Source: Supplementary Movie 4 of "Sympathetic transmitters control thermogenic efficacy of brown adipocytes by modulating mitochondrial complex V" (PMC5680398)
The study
The authors culture primary brown adipocytes from interscapular brown fat of 3- to 4-week-old male C57BL/6J mice and use live fluorescence imaging to test how the sympathetic transmitters norepinephrine (NE) and ATP affect heat production, mitochondrial membrane potential, pH, calcium and ATP.

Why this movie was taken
It gives the raw two-channel data for cells treated with 0.1 µM NE and 10 µM ATP together. Both panels show the same field by confocal microscopy (40x objective). Left, red: RhB-ME, a thermosensitive dye used for mitochondrial thermometry. Right, green: Rh800, a temperature-insensitive mitochondrial marker that also reports membrane potential (signal falls on depolarization). The authors use the Rh800/RhB-ME ratio as the thermal readout; the ratio is not shown here. The printed clock runs from -5.0 to 45.0 min; acquisition was every 30 s, with drugs added after about 5 min of baseline (label "NE+ATP"). Scale bar 20 µm.

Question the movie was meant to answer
How do the two dye signals change over time in individual brown adipocytes after NE and ATP are added together, and how alike are the cells?

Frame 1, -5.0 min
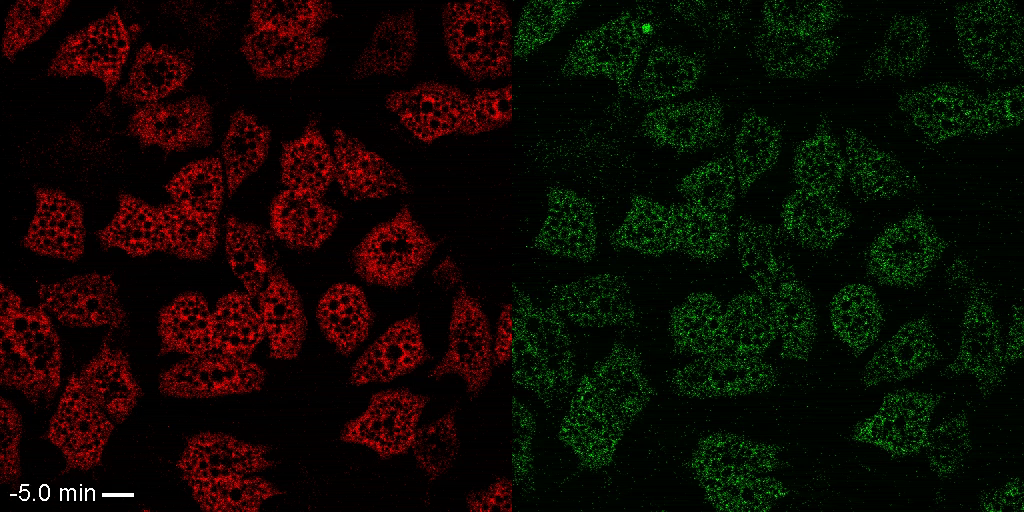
These are brown adipocytes, cells built to burn fuel for heat, and they are still at rest before any transmitter arrives. Their cytoplasm is packed with mitochondria wrapped around many small lipid droplets. Both dyes fill this cytoplasm as a fine mesh, leaving round dark holes that are most likely the droplets, with the nucleus probably accounting for some larger gaps. This multilocular pattern indicates differentiated cells with stored fuel.

In brown fat generally, NE acts through β-adrenergic receptors, cAMP and PKA to drive lipolysis. The freed fatty acids activate UCP1, which lets protons leak back into the matrix, so respiration speeds up and its energy is released as heat. ATP, a sympathetic co-transmitter, acts on purinergic receptors and can raise calcium. The experiment asks what the two do together. Both dyes are cations drawn into the matrix by its negative potential (PMC5719795), so depolarization should cost a mitochondrion RhB-ME as well as Rh800, and hyperpolarization should load it with both. Warming should dim RhB-ME alone.

At present both dyes are retained in the mitochondria-rich cytoplasm of nearly every cell, consistent with polarized mitochondria, though one frame cannot show that the baseline is steady. Cells already differ: a few are faint in both channels, perhaps because they hold fewer mitochondria, took up less dye or lie partly out of focus. Each cell is therefore best judged against its own baseline.

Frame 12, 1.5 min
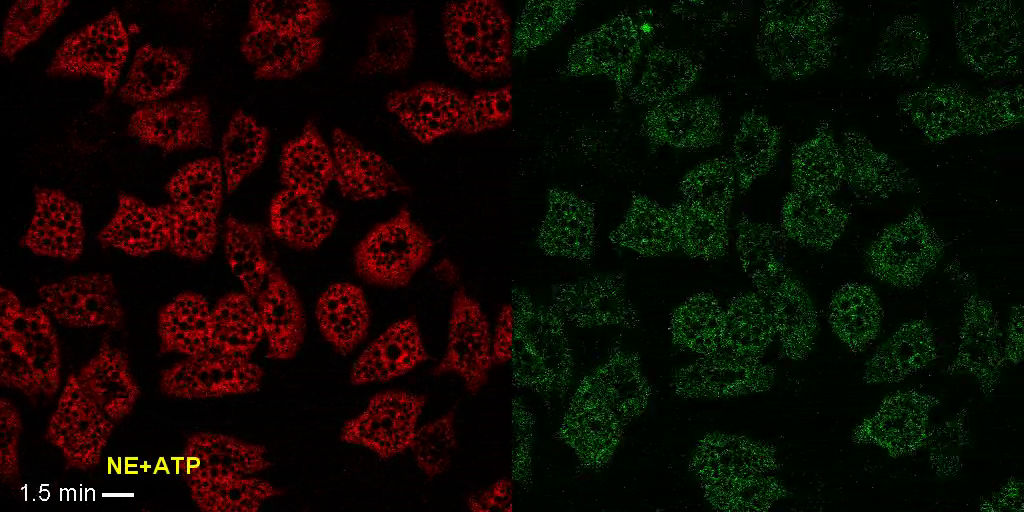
The brown adipocytes have now had NE and ATP for about 1.5 min, but neither dye shows a clear response yet. In most cells both RhB-ME and Rh800 are within a few percent of their pre-drug level, so there is no sign of warming or of a change in mitochondrial potential. The lipid droplets keep their size and place, so any lipolysis has not visibly consumed the stores.

The baseline was also steady. Rh800 dipped by only a few percent before the drugs and has come back, so bleaching or dye loss was minor. The mesh of both dyes looks softer than at the start, but it softened everywhere at once before the drugs without a matching loss of signal, so it is a recording effect and not mitochondrial remodelling.

A lag is plausible. In this study's separate calcium recording, ATP alone raises calcium within 1 to 2 min, but these dyes do not report calcium, and the NE route must pass through cAMP, PKA and fatty acid release before UCP1 activates. Cell-to-cell brightness differences persist from baseline, so they do not yet reveal different drug sensitivities.

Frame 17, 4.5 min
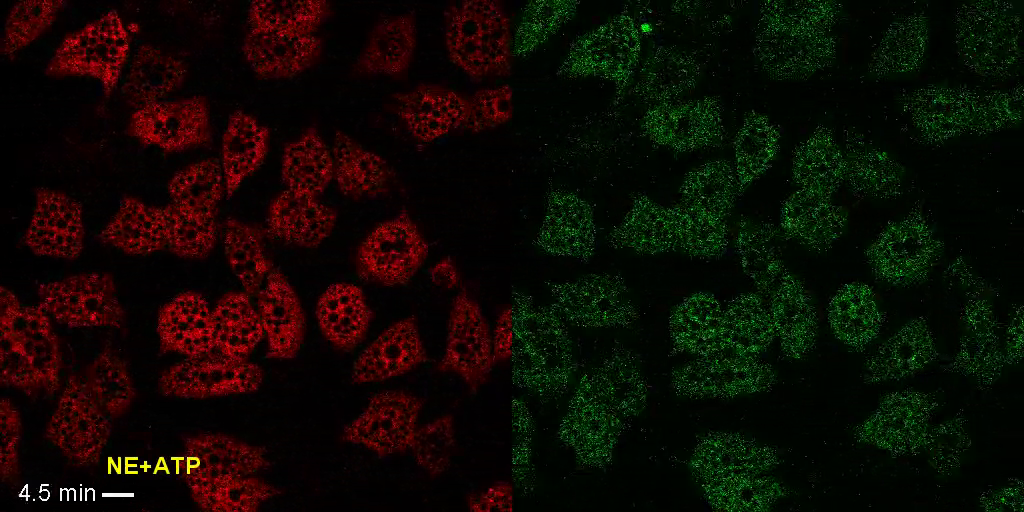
The brown adipocytes are now diverging, with the first cell-specific changes starting about 2.5 min after NE and ATP. RhB-ME falls by a fifth to two fifths in several cells, including the touching pair near the centre, two lower-left neighbours and, most strongly and abruptly, one upper-left cell. Others become brighter: both direct neighbours of that cell, the narrow cell beside the connected central group (by about half) and a faint cell near the top right. Uniform bleaching cannot explain opposite changes in adjacent cells.

Rh800 has risen by about a tenth in many cells, including some whose RhB-ME falls, so widespread depolarization has not begun. In the strongest dimmer RhB-ME is down by more than 40% within about 1.5 min while Rh800 is only about 10% down. That could be warming, or the start of UCP1-driven depolarization in which RhB-ME leaves first. In the central pair RhB-ME falls while Rh800 holds, which fits warming better without proving it.

The brightening cells gain both dyes, which cooling would not cause. Hyperpolarization fits well: this group reports that NE can drive ATP synthase in reverse as a proton pump, giving hyperpolarized and depolarized subpopulations (PMC9449420). A change in cell height or focus remains possible. Droplets remain largely intact.

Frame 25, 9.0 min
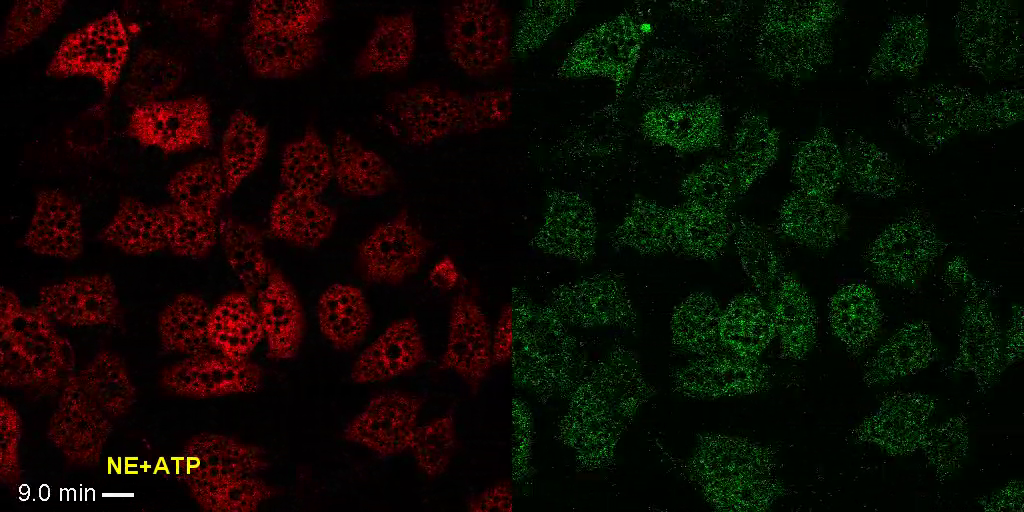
The brown adipocytes' response to NE and ATP is spreading but remains uneven and staggered between cells. RhB-ME is now below baseline in about two thirds of them. The touching pair at the upper right has lost about half its RhB-ME and a fifth to a third of its Rh800 since about 3 min, and the large cell to the lower right of the upper-central pair follows. The upper-central pair loses RhB-ME but keeps its Rh800, as warming would predict, though unequal leakage of the dyes could do the same.

Some cells pass through a rise before the fall. In the lower-central cluster the left cell gains both dyes until about 5.5 min, then loses about half its RhB-ME by 9 min, with Rh800 falling less and slightly later. A cell near the left edge peaks at about 7.5 min and turns down too. This sequence suggests hyperpolarization that gives way to depolarization, probably as UCP1 proton leak overtakes proton pumping. The cluster's middle cell meanwhile gains both dyes, Rh800 even more than RhB-ME. Heat spreads between touching cells far faster than this, so the contrast is unlikely to be temperature alone.

Both bright cells flanking the early strong dimmer also keep gaining both dyes. Droplets persist, so lipolysis, if active, has not visibly emptied the stores.

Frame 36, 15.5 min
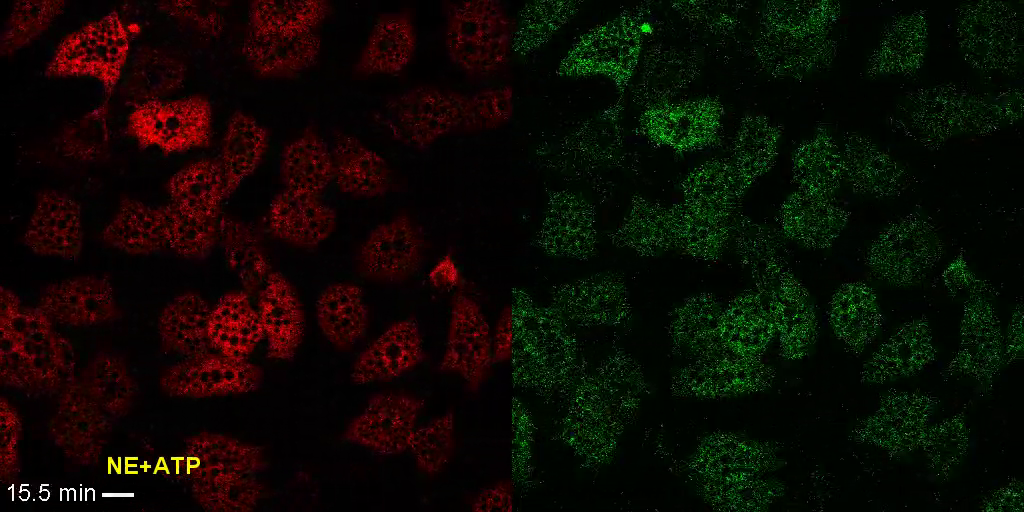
The brown adipocytes are now in a slow, sustained phase, with few abrupt switches. RhB-ME keeps sliding gradually in many cells, including the upper-central pair, the rounded cell beside the lower-central cluster and the droplet-rich cell above and to its right. Rh800 falls less in these, so the Rh800/RhB-ME ratio keeps rising, to a typical value about 40% above baseline. That fits continuing heat production without wholesale depolarization, but heat can hardly be the whole cause. By the dyes' solution calibration, 3.5% per degree near 33 °C (PMC5719795), it would mean roughly 9 °C of warming, whereas microsensors placed against brown adipocytes found 0.1 to 0.4 °C after NE (PMC10707128). Unequal movement of the two dyes probably contributes much of it.

The response is still far from uniform. The two bright upper-left cells go on gaining both dyes, and a nearly invisible cell beside them now shows a bright perinuclear rim. In the connected group, the upper cell has regained RhB-ME while its Rh800 rose, so a fall can partly reverse. The bright cell of the lower-central cluster retains strong RhB-ME, and the cluster's left cell stays dim beside it.

The strongest early dimmer has barely recovered in either dye. Droplets remain visible but look less crisp in some dim cells, which lower contrast could explain without lipid loss.

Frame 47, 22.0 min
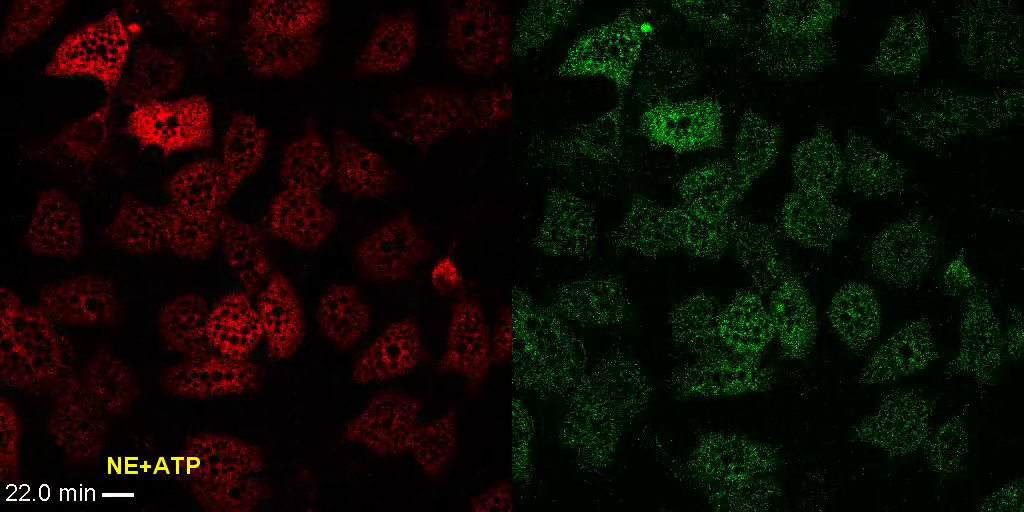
The brown adipocytes stay in the slow, sustained phase, and no cell switches abruptly. RhB-ME slides a little further in the connected group between the bright upper-left cells and the lower-central cluster, most in its upper cell, which loses part of its recent recovery. It also slips slightly in the cluster's right-hand cell, while the middle neighbour stays bright. Rh800 holds or rises in both of those falling cells, consistent with modest further warming, or unequal dye loss, while their mitochondria remain polarized. Only the left cell of the connected group loses some Rh800 as well, so mild depolarization is likely there.

Elsewhere the changes are small, suggesting that many cells are nearing a plateau, probably because UCP1 proton leak and faster respiration have come into balance. Slow bleaching is a weak explanation for the remaining drift, because several cells are still getting brighter.

The bright upper-left cells gain more of both dyes, Rh800 more than RhB-ME, and the early strong dimmer remains faint, so differences set up in the first ten minutes persist and in part widen. Droplets are still visible in most cells: after 22 min, any lipolysis has not visibly exhausted the stored fat.

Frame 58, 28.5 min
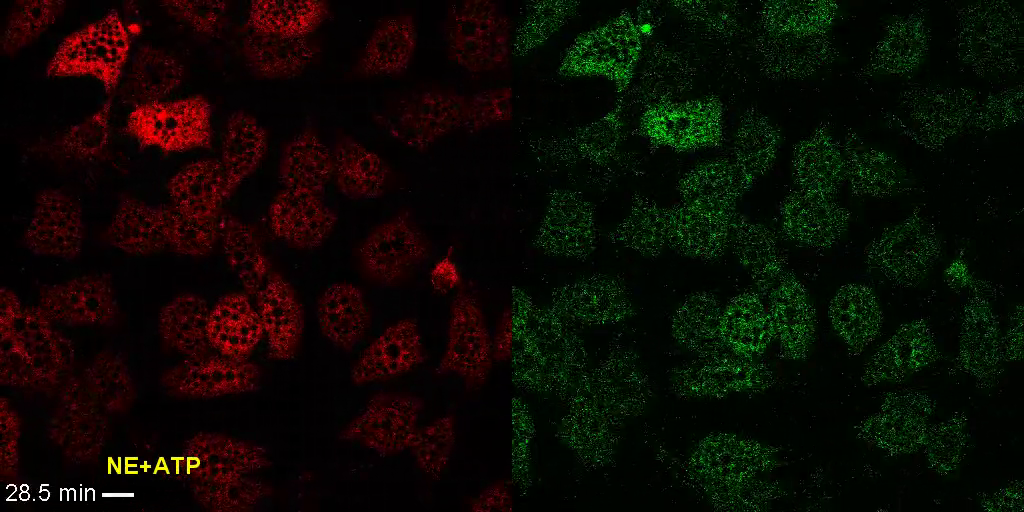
The brown adipocytes have largely settled into a plateau. From 22 to 28.5 min after NE and ATP, no cell switches abruptly, and RhB-ME stays nearly level in most of them. Cells making heat at a constant rate and losing it equally fast to the medium would hold a steady temperature, so a flat signal does not mean thermogenesis has stopped. It cannot prove that heating continues either.

A few cells still move. The upper cell of the touching pair at the top edge gains about a quarter more RhB-ME, and Rh800 rises with it. That points to rising mitochondrial potential, or to more of the cell entering the focal plane, and not to cooling. The right-hand cell of the lower-central cluster drifts the other way, losing about 15% of its RhB-ME and less Rh800.

Rh800 weakens by only a few percent in the connected central group, so further depolarization there is uncertain. Most cells still retain Rh800, which argues against general mitochondrial collapse.

The faint cells beside the bright upper-left pair become slightly clearer, perhaps as mitochondria repolarize, or through a small focus or shape change. The bright pair keeps gaining slowly and droplets persist, so the cells' differences are stable and visible fat is not exhausted.

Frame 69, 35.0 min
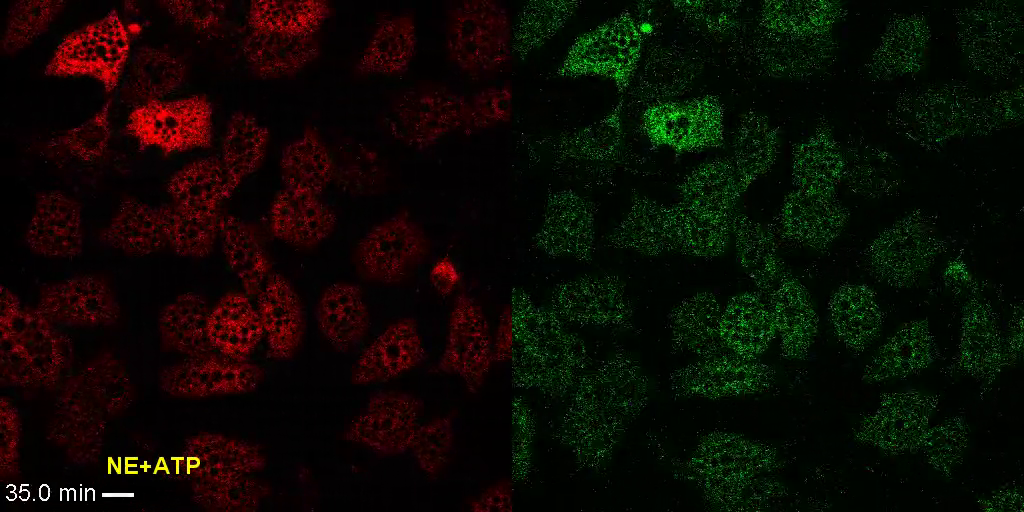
One brown adipocyte leaves the plateau late, while nearly all the others stay on it. The cell touching the right side of the upper-central pair begins to lose RhB-ME at about 30 min and is almost dark by 33 min, roughly half an hour after NE and ATP. Rh800 falls with it, to less than half its earlier level, leaving only a faint haze. Its touching neighbours keep both dyes, so bleaching or a field-wide focus shift cannot explain the loss.

Warming alone is also unlikely: it should spare Rh800, and heat would spread to the neighbours. The cell's mitochondria probably depolarized and released both dyes, perhaps because proton leak outran respiration or a permeability pore opened. Local rounding or lifting out of focus remains possible. Its droplets can no longer be made out, but lost contrast explains that without fat loss.

Elsewhere the changes are small and the droplets persist, so the shared plateau does not rule out late, abrupt responses in single cells.

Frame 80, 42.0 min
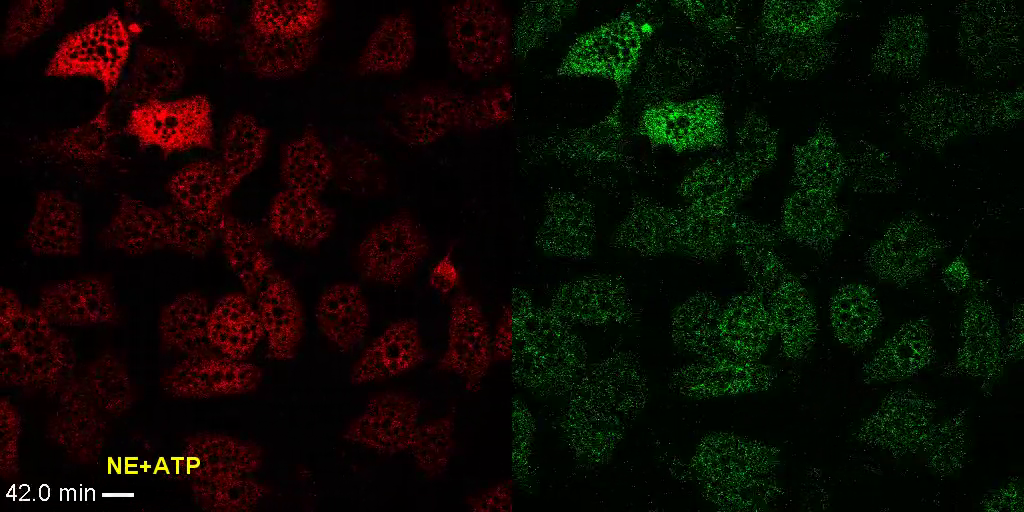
A second brown adipocyte is now beginning a late loss, while most of the others hold their plateau about 40 min after NE and ATP. It is the lower right-hand cell of the connected group below the bright upper-left pair, steady until about 40.5 min. By 42 min it has lost about a quarter of its RhB-ME, and its Rh800 has started to fall as well. Its left neighbour stays level in both dyes, and the cell above also holds. A loss confined to one cell and shared by both dyes suggests depolarization more than warming or bleaching, though a local height change could look similar this early.

The cell that lost both dyes near 33 min stays a faint haze, so its mitochondria have not visibly recovered within 9 min. That makes a brief depolarization unlikely, though a lasting change in shape or height still fits.

In the lower-central cluster, the bright middle cell keeps dimming slowly, as it has since about 9 min, while its left neighbour stays dim and level. Their contrast narrows because the brighter cell is giving up dye, not because the dim one recovers. Droplets remain in the cells that kept their dye, so 42 min of stimulation has not visibly emptied their fat.

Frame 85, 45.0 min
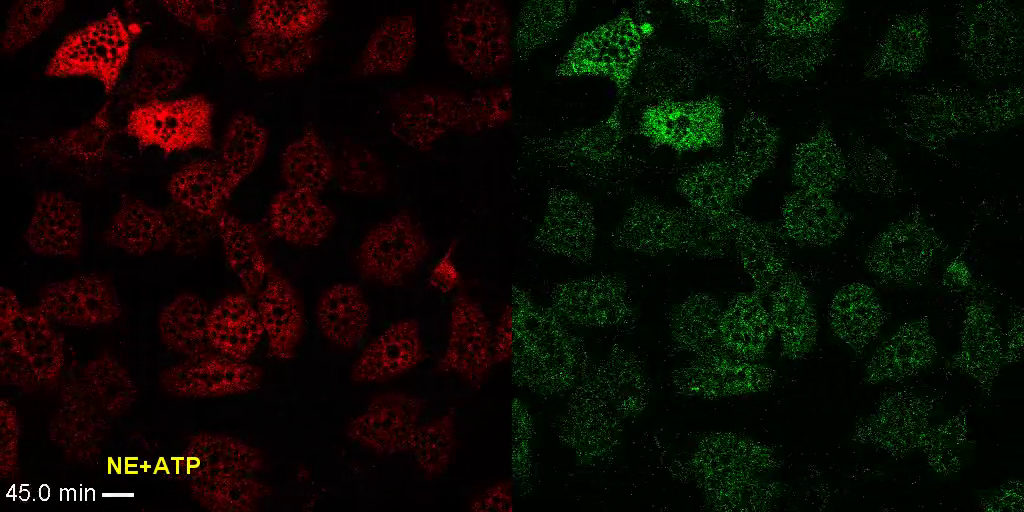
The second brown adipocyte completes its late loss, while most others stay on the plateau. It is the right-hand of the two side-by-side cells in the lower connected group. Between about 41 and 43.5 min its RhB-ME drops by half to a faint haze, and Rh800 fades more slowly and less completely, still falling at 45 min. Its left neighbour keeps its RhB-ME and shows its droplets more clearly, so bleaching or a whole-field focus shift cannot explain the loss. Heat would also spread to that neighbour, so depolarization with dye release is probable, although a local height change remains possible.

Because RhB-ME leaves ahead of Rh800, the Rh800/RhB-ME ratio climbs in this cell just as it collapses. A ratio rise in one cell therefore need not mean that it has warmed.

The late loss near 33 min is not unique. The earlier dye-lost cell remains faint, while the bright upper-left pair ends at about twice its baseline or more in both dyes.

Overall, about three quarters of the cells end with less RhB-ME, typically by 30 to 50%, and Rh800 better preserved. That is compatible with warming plus unequal dye loss, but individual cells collapse at very different times. Droplets persist, so 45 min has not visibly exhausted the fat.

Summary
Brown adipocytes turn stored fat into heat. In brown fat generally, NE triggers lipolysis, and fatty acids activate UCP1 so that protons leak into the mitochondrial matrix and respiration speeds up; ATP acts on purinergic receptors and can raise calcium. At -5 min these multilocular cells held both dyes in their mitochondria-rich cytoplasm, and both signals stayed within a few percent until the drugs.

No clear response appeared at 1.5 min. From about 2.5 min the cells diverged: Rh800 rose about a tenth in many, RhB-ME fell in many, one upper-left cell lost RhB-ME abruptly and Rh800 after it, and its direct neighbours gained both dyes. Some cells rose first and then fell, between about 5 and 9 min. By 15.5 min the decline was slow, with Rh800 better preserved, and most cells reached a near-plateau between 22 and 28.5 min. Two cells then lost dye late, over 30 to 33 and 41 to 43.5 min, probably by depolarizing. Lipid droplets persisted in most cells, so visible fat was not exhausted by 45 min.

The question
The movie answers this well for the signals, less so for heat. In about three quarters of the cells RhB-ME falls, mainly over the first 20 min, to a median across all cells near 70% of baseline, while median Rh800 ends near baseline (compare 4.5 and 22 min). The cells are not alike: at 45 min the bright upper-left pair has about 2 to 3 times its baseline of both dyes, one cell beside it dims within 4.5 min, and others collapse late (35 and 45 min).

The cause is not settled. The ratio rises by nearly half in the typical cell, which as temperature alone would mean about 11 °C at 3.5% per degree (PMC5719795), far above the 0.1 to 0.4 °C measured by microsensors on brown adipocytes (PMC10707128). Unequal dye movement probably contributes much of it. In the companion NE-only field, cells also split into gainers and losers, but the dyes fall more nearly together and the median ratio rises by less than 10%. That suggests that ATP adds to the ratio change, but each condition is a single field, and no untreated or ATP-only dye recording is available, so synergy is not established.

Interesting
Two adipocytes lose RhB-ME abruptly, from about 30 and 41 min, with weaker Rh800 loss, while touching neighbours keep theirs. Late losses also occur in the NE-only field, so added ATP is not required. Permeability transition or runaway proton leak could explain them. I am fairly confident of depolarization, unsure of mechanism. Cyclosporin A, UCP1-null cells and z-stacks would test it, with a vehicle control for phototoxicity.

The bright upper-left pair gains both dyes and keeps gaining. The same group reports that NE can reverse ATP synthase into a proton pump, giving hyperpolarized and depolarized subpopulations (PMC9449420), and this pair fits the first. Scarce UCP1, thickening or uptake of released dye are alternatives. The gain is clear, its cause uncertain. Oligomycin, UCP1 staining, a volume marker and FCCP would help.

A small, compact cell at the right, faint at baseline, is about three times brighter in RhB-ME by 9 min and bears a thin process by 22 min. A nearly invisible cell beside the bright pair brightens similarly. Neither shows obvious droplets, so they may be preadipocytes or macrophages, or retracting adipocytes. Confidence is low; lineage markers and time-lapse z-stacks would identify them.

